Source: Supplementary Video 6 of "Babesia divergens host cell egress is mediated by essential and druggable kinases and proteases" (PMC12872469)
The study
The authors study how B. divergens, a single-celled tick-borne parasite that grows inside red blood cells, leaves one red cell (egress) and enters another (invasion). They use live microscopy, transcriptomics, inhibitors and inducible knockdown of candidate genes.

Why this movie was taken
It tests one candidate, the aspartyl protease ASP3. Parasites carry a tag on ASP3 for inducible knockdown (Shield-1 removed, 1 mM glucosamine added) and were filmed 18-24 h after induction. Cultured in human red blood cells, they were given 500 µM 8-Br-cGMP, a cell-permeable cGMP analogue used as the stimulus for egress, just before imaging. Single panel, greyscale transmitted-light view with no fluorescent marker mentioned; 60x oil lens, 37 °C. Frames are 0.25 s apart; the magenta clock runs from 0.00 to 42.50 s. No scale bar is printed. No control panel is included.

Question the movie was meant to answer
How do parasites with reduced ASP3, and the red blood cells around them, behave after 8-Br-cGMP is added?

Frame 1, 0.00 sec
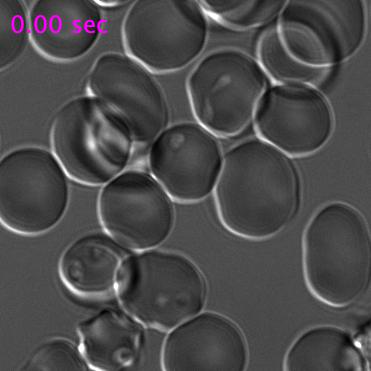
Human red blood cells here host *Babesia divergens*, which multiplies inside them by fission, commonly giving paired pear-shaped daughters. Unlike *Plasmodium*, *Babesia* soon loses its vacuole and lies directly in the red cell cytoplasm, so an escaping parasite mainly has to breach the host membrane and its spectrin skeleton.

In related parasites, cGMP activates protein kinase G, which raises calcium, triggers secretion from apical organelles and starts motility. 8-Br-cGMP should enter that pathway near the top. ASP3 relatives in *Toxoplasma* and *Plasmodium* (plasmepsins IX and X) cleave secreted proteins into working forms, so ASP3 probably acts in preparing the effectors rather than in sensing cGMP. *Toxoplasma* without ASP3 still glides and attaches but invades and exits poorly (PMC5595437). The test is whether *Babesia* depleted of ASP3 can still turn the signal into motility, host rupture and entry into a new cell.

At time zero, the parasites visible are still enclosed. Two elongated pale bodies, probably paired daughters, lie in one upper cell, and a small rounded body sits in its neighbour below. Two small spots mark parasites in a large lower cell, and the small cell beside it holds at least two bodies. These hosts are haemoglobin-dark, so none has visibly lysed; only the large lower one is already slightly uneven at its margin. One spiky cell with a round inclusion is already crenated, which may be stress rather than a response. A single frame cannot show motility.

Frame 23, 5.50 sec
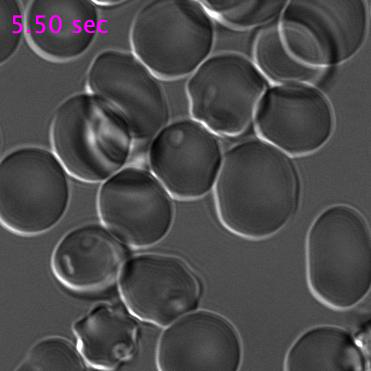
Within seconds of the stimulus, parasites in two host cells become active and their hosts begin to buckle, so reduced ASP3 has not blocked this early stage. In the paired-parasite cell near the top, the elongated bodies shift and change orientation. In the large lower cell, also infected, two small spots give way to a broader, changing body near the rim. Both hosts become scalloped from about 2.75 s, while nearby cells without visible parasites stay smooth, which argues against a general osmotic effect of the drug.

The parasites' actin–myosin motor probably drives this movement. Buckling extends beyond the parasite's position, so pushing may be joined by a change in host skeleton or volume; the movie cannot separate these.

Responses are uneven: in the small cell one parasite goes from rounded to rod-like, through reshaping or turning, while the single rounded parasite in the central cell barely changes. All these hosts keep their dark haemoglobin, and no parasite has escaped.

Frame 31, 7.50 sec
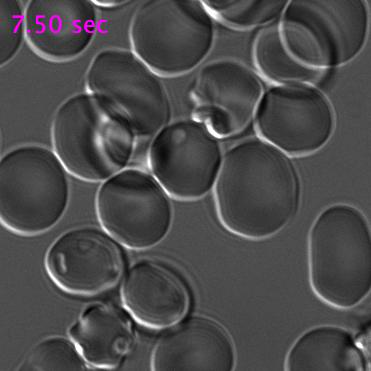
The effort is now turning into strong, local deformation of the host, but neither active host has visibly opened. In the paired-parasite cell, buckling gathers along the margin facing the central cell: from about 5.75 s a dark fold deepens there, and by 7.25 s the edge has been drawn inward and carries bright knobs. A parasite gripping the membrane from inside and pulling on it could do this; *B. divergens* is known to invaginate its host's membrane this way before exit (PMC6148197). The knobs could be folds of the host or a parasite tip under stretched membrane. I cannot tell which, and no separate parasite is seen outside.

The large lower cell does the opposite. Its scallops fade, and by 7.50 s it is smoother and smaller in outline. The parasite's distinct spot near the rim gives way to faint streaks by 6.25 s, probably because it moved deeper or out of focus. Tilting or volume loss could explain the smaller outline; its still-dark interior argues against complete haemoglobin release.

The small cell's rod and the central cell's rounded parasite persist, so responses remain uneven.

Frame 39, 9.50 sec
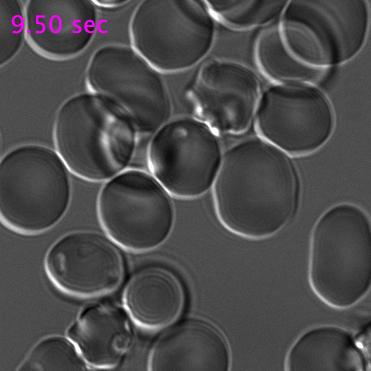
The two active hosts are now changing shape in different ways, with no clear rupture or parasite escape. In the paired-parasite cell, deformation spreads from one margin to the whole cell. The dark fold beside the central cell shrinks from about 8.25 s while the knobs merge into a ragged bright edge, and by 9.25 s the far side is also wrinkled and the interior patchy. Parasites still driving around inside could cause this, as could a weakening spectrin skeleton; their outlines are too unclear to tell.

The large lower host instead rounds up, going from oval to a smaller circle by 9.50 s with its streaks gone. It is probably becoming more spherical, as *Plasmodium* hosts do before rupture, although turning on edge or moving out of focus (it blurs at 9.25 s) could contribute. The rings inside it are probably optical, so parasite position and haemoglobin loss cannot be judged.

The central cell's parasite stays rounded despite its neighbour's upheaval, but its host begins to change: a dark band and a widening bright dent develop at the margin away from the parasite from about 7.5 s. This may be a slow response, or pressure and tilt among crowded cells. The small cell's rod remains, only fainter.

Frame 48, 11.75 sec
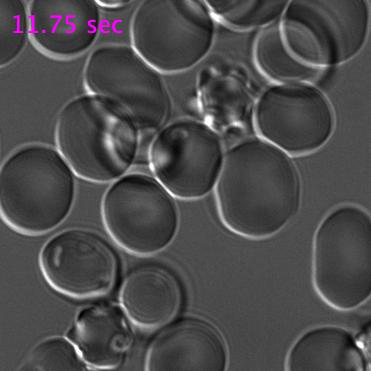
The paired-parasite host crumples: over about two seconds it goes from a wrinkled disc to a smaller, knobbly body. From about 9.75 s a deep round pit with a bright lip opens on the far side, roughly opposite the ragged edge, so two places are now drawn in. Each paired daughter could be pulling on its own patch of membrane; *B. divergens* sisters have been seen doing so at opposite sides of a host (PMC6148197). The margin is lobed by 11.00 s, and knobs surround a patchy interior by 11.50 s. Knobs on every side are hard to explain by pulling alone, so the host is probably also losing skeletal support, membrane area or volume. Dark patches remain inside, but haemoglobin loss cannot be judged. A soft bright body persists just beyond the margin facing away from the smooth right-hand neighbour; it could be a parasite partly emerging or a membrane bleb, so I would not call egress yet.

In the central host, the rounded parasite looks hooked by 11.75 s and the marginal dent keeps widening. This suggests a slower response, though tilt is possible.

The rounded lower host has not burst, and the small cell's rod is distinct again, so its earlier fading was probably focus.

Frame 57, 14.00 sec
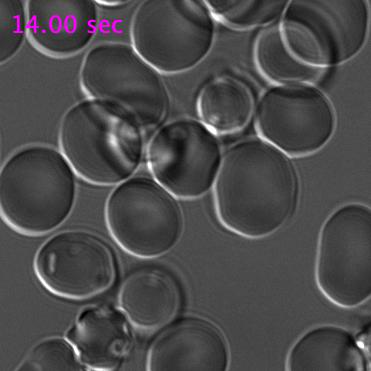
The paired-parasite host passes from spiky to nearly spherical without visibly releasing a parasite. Its knobs shrink from about 12.5 s, and by 14.00 s the outline is almost circular, though the interior is still mottled and a bright patch sits just inside the rim near the central cell. That patch could be a parasite or the last fold. The soft body at the margin merges back by about 13 s, which favours a bleb over an escaping parasite.

The large lower host also buckled and then rounded, so rounding is probably a real host response rather than tilt. The new circle has about three-quarters of the disc's diameter, roughly 6 µm if the disc was 8 µm. A sphere of that size can hold a normal red cell's volume, so the host need not have shrunk; instead it must lose, fold or internalise surface membrane. A loosened spectrin skeleton with membrane shedding could do this, and swelling may contribute. Neither host has visibly burst; a slow haemoglobin leak remains possible, and the parasites inside are not clearly resolved.

The central host's dimple and dark band persist and its outline becomes slightly angular, which supports a delayed response. The small cell's rod remains enclosed.

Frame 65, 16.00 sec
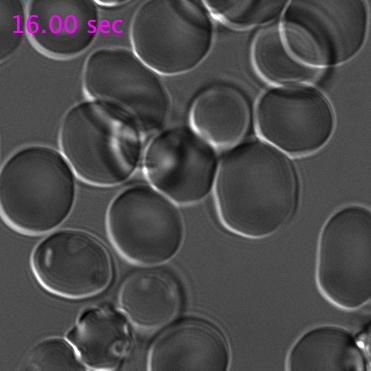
The paired-parasite host completes its change to a smooth sphere without a visible burst. The last knobs and interior patches disappear by about 15 s, followed by faint, probably optical, rings. It now closely resembles the rounded lower host, which suggests a shared end state. Both interiors look paler than those of neighbouring discs, so haemoglobin may be leaking through a permeable membrane, but a sphere refracts light differently and transmitted light cannot settle this.

Between about 15.25 and 15.75 s this sphere shifts against the central host, whose shared edge flattens while it and other nearby cells are displaced. Parasite motility, released adhesion or local flow could drive this; no parasite emerges.

The central host's hooked parasite becomes indistinct as the cell moves, so that is not evidence of exit; its dimple persists. In the lower host two bright spots are now visible at separate points of the rim, probably its two parasites, still inside. The small cell's rod remains enclosed.

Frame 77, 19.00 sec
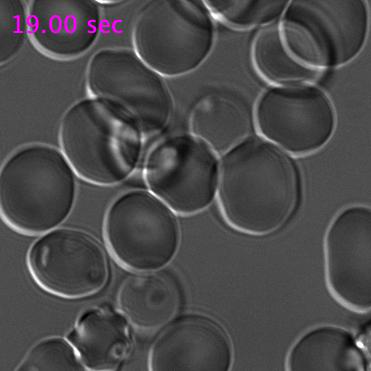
One parasite has now probably left the upper host, the first visible exit, while that host loses haemoglobin through a permeable membrane. From about 17 s the host's interior fades, losing roughly half its contrast by 19.00 s while neighbouring discs keep their density; that selective fading favours leakage over purely optical paling. A bright knot gathers where the host tapers to a point between the central cell and the large neighbour below. At 18.25 s a small body lies just beyond that point, over the large neighbour, and by 19.00 s a dark streak has moved along that neighbour's edge toward the right-hand cell. The passage through the membrane is not resolved, but place and timing fit exit through a local opening, without a burst. A second body stays just inside the upper rim, so paired daughters have probably separated; in *B. divergens* sisters can leave one at a time or stay behind (PMC6148197).

The rounded lower host pales too and still holds two bodies: a bright one at the upper rim and another that moves inward from the rim, turning dark and round by about 18 s as position or focus changes. ASP3's contribution cannot be judged without a control.

The central host's bright dimple sharpens into a lobed shape, but this cell remains dark; the small cell's rod stays put.

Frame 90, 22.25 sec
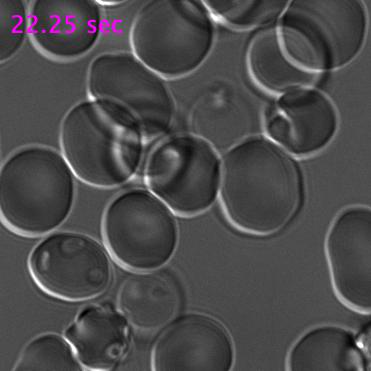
The escaped parasite now attacks a new red cell, the previously smooth one to the right of the upper ghost, so reduced ASP3 does not seem to have blocked host engagement here. It reaches the corner where ghost, large neighbour and right-hand cell meet by 19.50 s and appears on the right-hand cell at 20.00 s, roughly 5 µm from where it emerged 1.75 s earlier. It lies farther in by 20.50 s. The cell then creases sharply around it and draws in its edge by 21.25 s, and at 22.25 s a fold borders a rounded dark body. In *B. divergens* the host membrane curves and folds around the merozoite before entry, but penetration averages about 34 s (PMC6148197), so the body probably still lies at the surface. That the arrival matches the departure makes a resident parasite waking up unlikely.

The ghost fades to a faint outline. The bright body at its upper margin, probably the sister parasite, is two-lobed and has slid more than 1 µm along the rim. In the paler lower host, the dark body shifts toward the rim while its bright partner moves inward beside it, so both remain there. The small cell shows rounded bodies beside its rod, all enclosed; the central host stays dark.

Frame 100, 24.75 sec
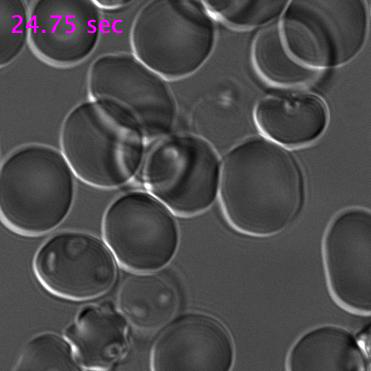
The probable invader is still wrestling with the right-hand red cell, and the site of deformation travels around that host. The sharp fold at its ghost-facing margin tightens into a knot at about 22.75 s. By 23.50 s the cell has become a flattened oval creased along the margin away from the large neighbour below, and by 24.75 s that edge is drawn into a notch holding a small bright knob. A parasite gliding over the surface, or gripping and turning the cell, could do this. The notch may be where it is pushing in, but the parasite's outline is lost among the folds, so entry is not shown. The host stays dark, so it has not visibly lysed.

In the lower ghost, the bright and dark bodies both look bright by 23.50 s, through focus or tilt, and move about 3 µm apart by 24.75 s. They are probably daughters left behind after haemoglobin loss, now separated and moving. The upper ghost keeps one bright body at its rim as its outline fades further. Permeabilisation and parasite departure therefore look separable here. The small cell's parasites remain enclosed.

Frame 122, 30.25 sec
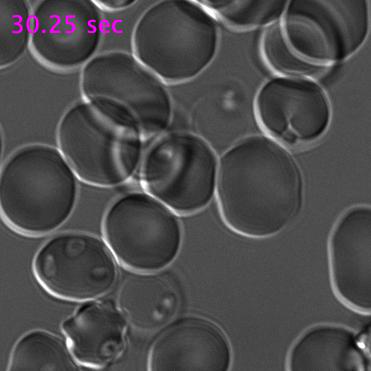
The parasite engaging the right-hand red cell repeatedly grips and releases this host without a resolved entry. The top notch loosens into a ragged margin by 26.50 s, and the cell springs back to a round disc by 27.50 s. The contact then runs from the ghost-facing side to the lower rim, where a deep pinch with folds radiating inward forms by 30.25 s. Its course, roughly 2 µm/s for cells of ordinary size, is faster than the 1.2 µm/s measured for gliding *B. bovis* (PMC3323635), so the host probably also turns; *B. divergens* merozoites are known to drag and rotate red cells (PMC6148197). The quick recovery points to elastic deformation driven locally by the parasite. Surface gliding is likeliest, but a parasite inside the host is not excluded.

Motility is clearest in the lower ghost. One body travels around the inner rim from 24.75 s and reaches its partner by about 28 s, some 4 µm at about 1.3 µm/s, close to that gliding speed. Both remain confined although haemoglobin has gone. The upper ghost's body slides farther along the rim. Reduced ASP3 has not abolished motility here; entry remains unproven. The small cell's parasites stay enclosed.

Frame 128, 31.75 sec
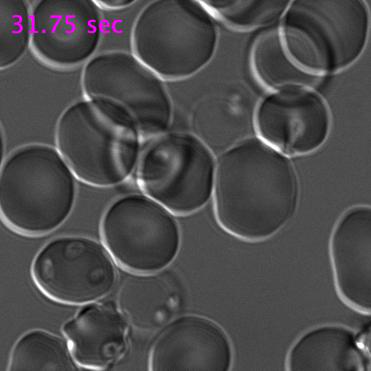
The parasite at the right-hand red cell now seems to pass from gripping the rim to pushing inward, the strongest sign of entry so far. For the first half second it stays as a small body in the pinched rim, with folds radiating ahead of it. The pinch then reshapes into a bright notch by 31.25 s, and by 31.50 s a bright spot lies well inside the outline, trailing a dark streak. At 31.75 s this is a pear-shaped body roughly 3 µm from the rim, if the cell is of ordinary size, still joined to it by the streak.

In related parasites, actin–myosin force drives the parasite through a tight junction into an invaginating host membrane; the streak could be that neck or a remaining fold. A parasite sliding across the host's face would look similar, so internalisation is not proven. The host rounds up, shifts against its large neighbour and stays dark, so it has not visibly lysed.

Both ghosts keep their bodies, and the small cell's parasites remain enclosed.

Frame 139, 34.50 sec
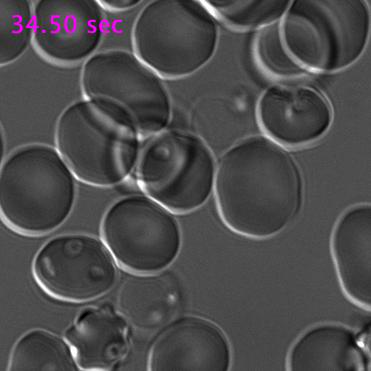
The probable invader has not settled at the lower rim. Its grip on the right-hand red cell shifts to the opposite side, which weakens my reading of the inward push as entry. The streak first lengthens, with the pear-shaped body reaching mid-cell by 32.75 s, and at 33.00 s it spans most of a blurred host. By 33.50 s the lower rim is smooth again and folds radiate from the upper margin, which is pinched into a ragged notch by 34.00 s. A small bright body lies just inside it at 34.50 s.

A parasite gliding across the host's face, dragging a membrane fold, would explain this. Crossing a cell's width in about a second is fast for gliding, though, so the host probably also rolled. A parasite already inside and pressing outward remains possible. The rapid recovery and dark interior show that this host has not visibly lysed.

Both ghosts still hold bodies; the lower pair shifts only slightly, partly through focus. The small cell's parasites and the central host's rounded one remain enclosed.

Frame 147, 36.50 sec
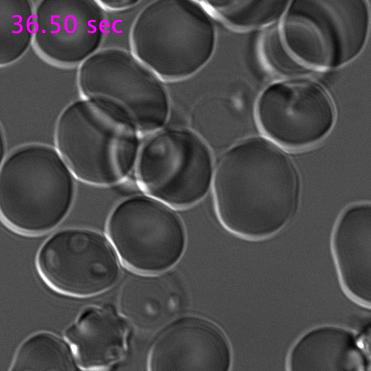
The probable invader now stays at one place on the right-hand red cell, after several seconds of moving its grip around the rim. The upper pinch holds its position throughout, while its ragged folds smooth out. By 36.25–36.50 s the host has a rounder outline, and a single wedge tapers from the rim to a small bright point near mid-cell. A fixed site with relaxing folds fits a parasite that has anchored and is drawing host membrane inward, as in the tight-junction entry of related parasites. It also fits a stalled attempt, with a dimple held under an attached parasite. The parasite's body is not resolved, so entry remains unproven; the dark interior argues against lysis.

In the lower ghost, one body shifts by about 1 µm around the other at about 35.25 s, keeping a spacing of about 2 µm. Both are retained, and for now move less than they did before 28 s.

The small cell's three visible bodies keep their arrangement as their host drifts slightly. They remain enclosed, showing how uneven the response to the same stimulus still is.

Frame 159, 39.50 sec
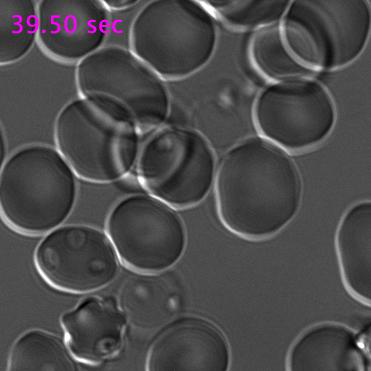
The right-hand red cell springs free of whatever was holding it, so the fixed wedge I noted at 36.50 s was not a committed entry. By 36.75 s the wedge has gone, and from 37.00 s the cell is a smooth oval apart from its ghost-facing upper rim. Recovery within a quarter second fits elastic membrane released when a parasite lets go. A small bright-and-dark notch then creeps along that rim until about 38.75 s, and from 39.25 s a small bright body lies just outside it. This is probably the same parasite, detaching from the surface, which leaves little room for one hidden inside. Attachment and deformation without stable entry could reflect poorly processed invasion proteins, but many normal *B. divergens* merozoites also fail to enter (PMC6148197).

In the lower ghost, one body leaves its partner from about 38 s, travelling roughly 2 µm by 39.25 s while the outline hardly moves. That argues for persisting motility, yet both remain within the ghost. The upper ghost's body shifts more than 1 µm relative to its host and now appears to lie on or just outside the rim, so it may have partly crossed the membrane. The small cell's parasites remain enclosed.

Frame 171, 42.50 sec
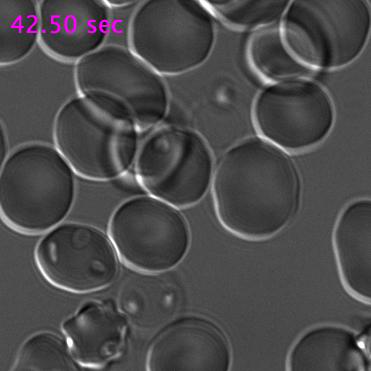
The probable detached parasite has moved to a new red cell, which strengthens the view that it left the right-hand host. It briefly touches that host again at about 40.5 s, then moves about 2 µm to the lower rim of the overlapped cell above by 41.00 s. It stays there as a bright spot until 42.00 s; at 42.25 s a small bright spot lies just inside the rim, and by 42.50 s dark patches appear in that cell. This may be the start of another deformation, or the parasite sliding under or over the cell; half a second is not entry. The former host stays smooth and dark.

In the lower ghost, the wandering body turns back toward its partner and then moves along the opposite rim, the pair staying over 3 µm apart and both confined. The upper ghost's body remains on or just outside its rim. In the small cell, one body narrows to a rod, by turning or focus, with all three enclosed.

By the end, parasites with reduced ASP3 can move, their hosts lose haemoglobin, one has probably left its host, and no stable invasion is shown. That fits poorly matured egress or invasion proteins. But about 28% of parasites from paired forms stay behind even in ordinary cultures (PMC6148197), and residual ASP3 and the missing control leave this unproven.

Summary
*B. divergens* lies directly in red cell cytoplasm, so egress requires breaching the host membrane and its skeleton. cGMP probably acts through protein kinase G, calcium and secretion to start motility and membrane damage. Two infected hosts buckled within 5.5 s. The lower one rounded by 9.5 s. The upper one, with paired parasites, was drawn in at two places, became knobbly (11.75 s) and then spherical (about 15 s). Both paled from about 17 s, probably through haemoglobin leakage.

At 18.25 s one parasite appeared just outside the pointed end of the upper host, probably through a local opening, and reached the right-hand red cell by 20 s. It pinched and folded this host at changing sites; the inward push at 31.75 s resembled entry, but the cell sprang back by 37 s and stayed smooth and dark. The parasite then detached and moved to another cell. Its probable sister stayed at the upper ghost's rim, at the end on or just outside it. The lower ghost's two parasites moved around inside but never left. The central and small infected cells never visibly lysed.

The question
The movie answers partly. After 8-Br-cGMP, parasites under ASP3 knockdown conditions still move, and two hosts deform, round and apparently lose haemoglobin (0.00, 11.75 and 22.25 s). Of four parasites in those hosts, one probably leaves (18.25 s), one ends at the rim and two stay inside (42.50 s). The escaped one strongly deforms a new host (22.25, 31.75 s), which recovers without visible parasite or lysis (42.50 s). In the study's Video 1, without a stated knockdown, one host goes from buckling to sphere to ghost in under 2 s, with parasites leaving as it empties. Here the spherical stage alone lasts about 3 s in one host and over 7 s in the other. *Toxoplasma* lacking ASP3 also glides while trapped in spherical hosts (PMC5595437). All this fits a defect after activation, in permeabilisation, departure or stable entry. It cannot assign that defect to ASP3: the comparison is one event, normal *B. divergens* also leaves parasites behind and often fails to enter (PMC6148197), knockdown is not measured per parasite, and filming lasts only 42.5 s, whereas normal invasion averages 72 s.

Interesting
1. Both lysing hosts buckle, become spherical and then pale. In the study's cytochalasin D movie, a host also buckles, rounds and empties while its parasites hardly move, so these host changes probably need secreted factors rather than parasite movement. I am fairly sure of the order, unsure of the cause. Imaging labelled membrane, calcium and spectrin together with haemoglobin absorbance would test it.

2. The lower ghost's parasites stay motile yet confined: one circled the rim at about 1.3 µm/s, near the gliding speed of *B. bovis* (PMC3323635). Leakage and departure may therefore need different effectors. Confinement is clear over this period, and active movement is very likely. Membrane label and dextrans of graded size, compared with uninduced parasites, would show whether the holes are too small or the exit force too weak.

3. The small cell's three parasites and the central cell's one stay enclosed under the same stimulus. They may be at a stage not yet competent for egress, or differ in ASP3 depletion. The difference is clear, its explanation a guess. Stage reporters, single-parasite ASP3 staining and longer filming of synchronised cultures would separate these.

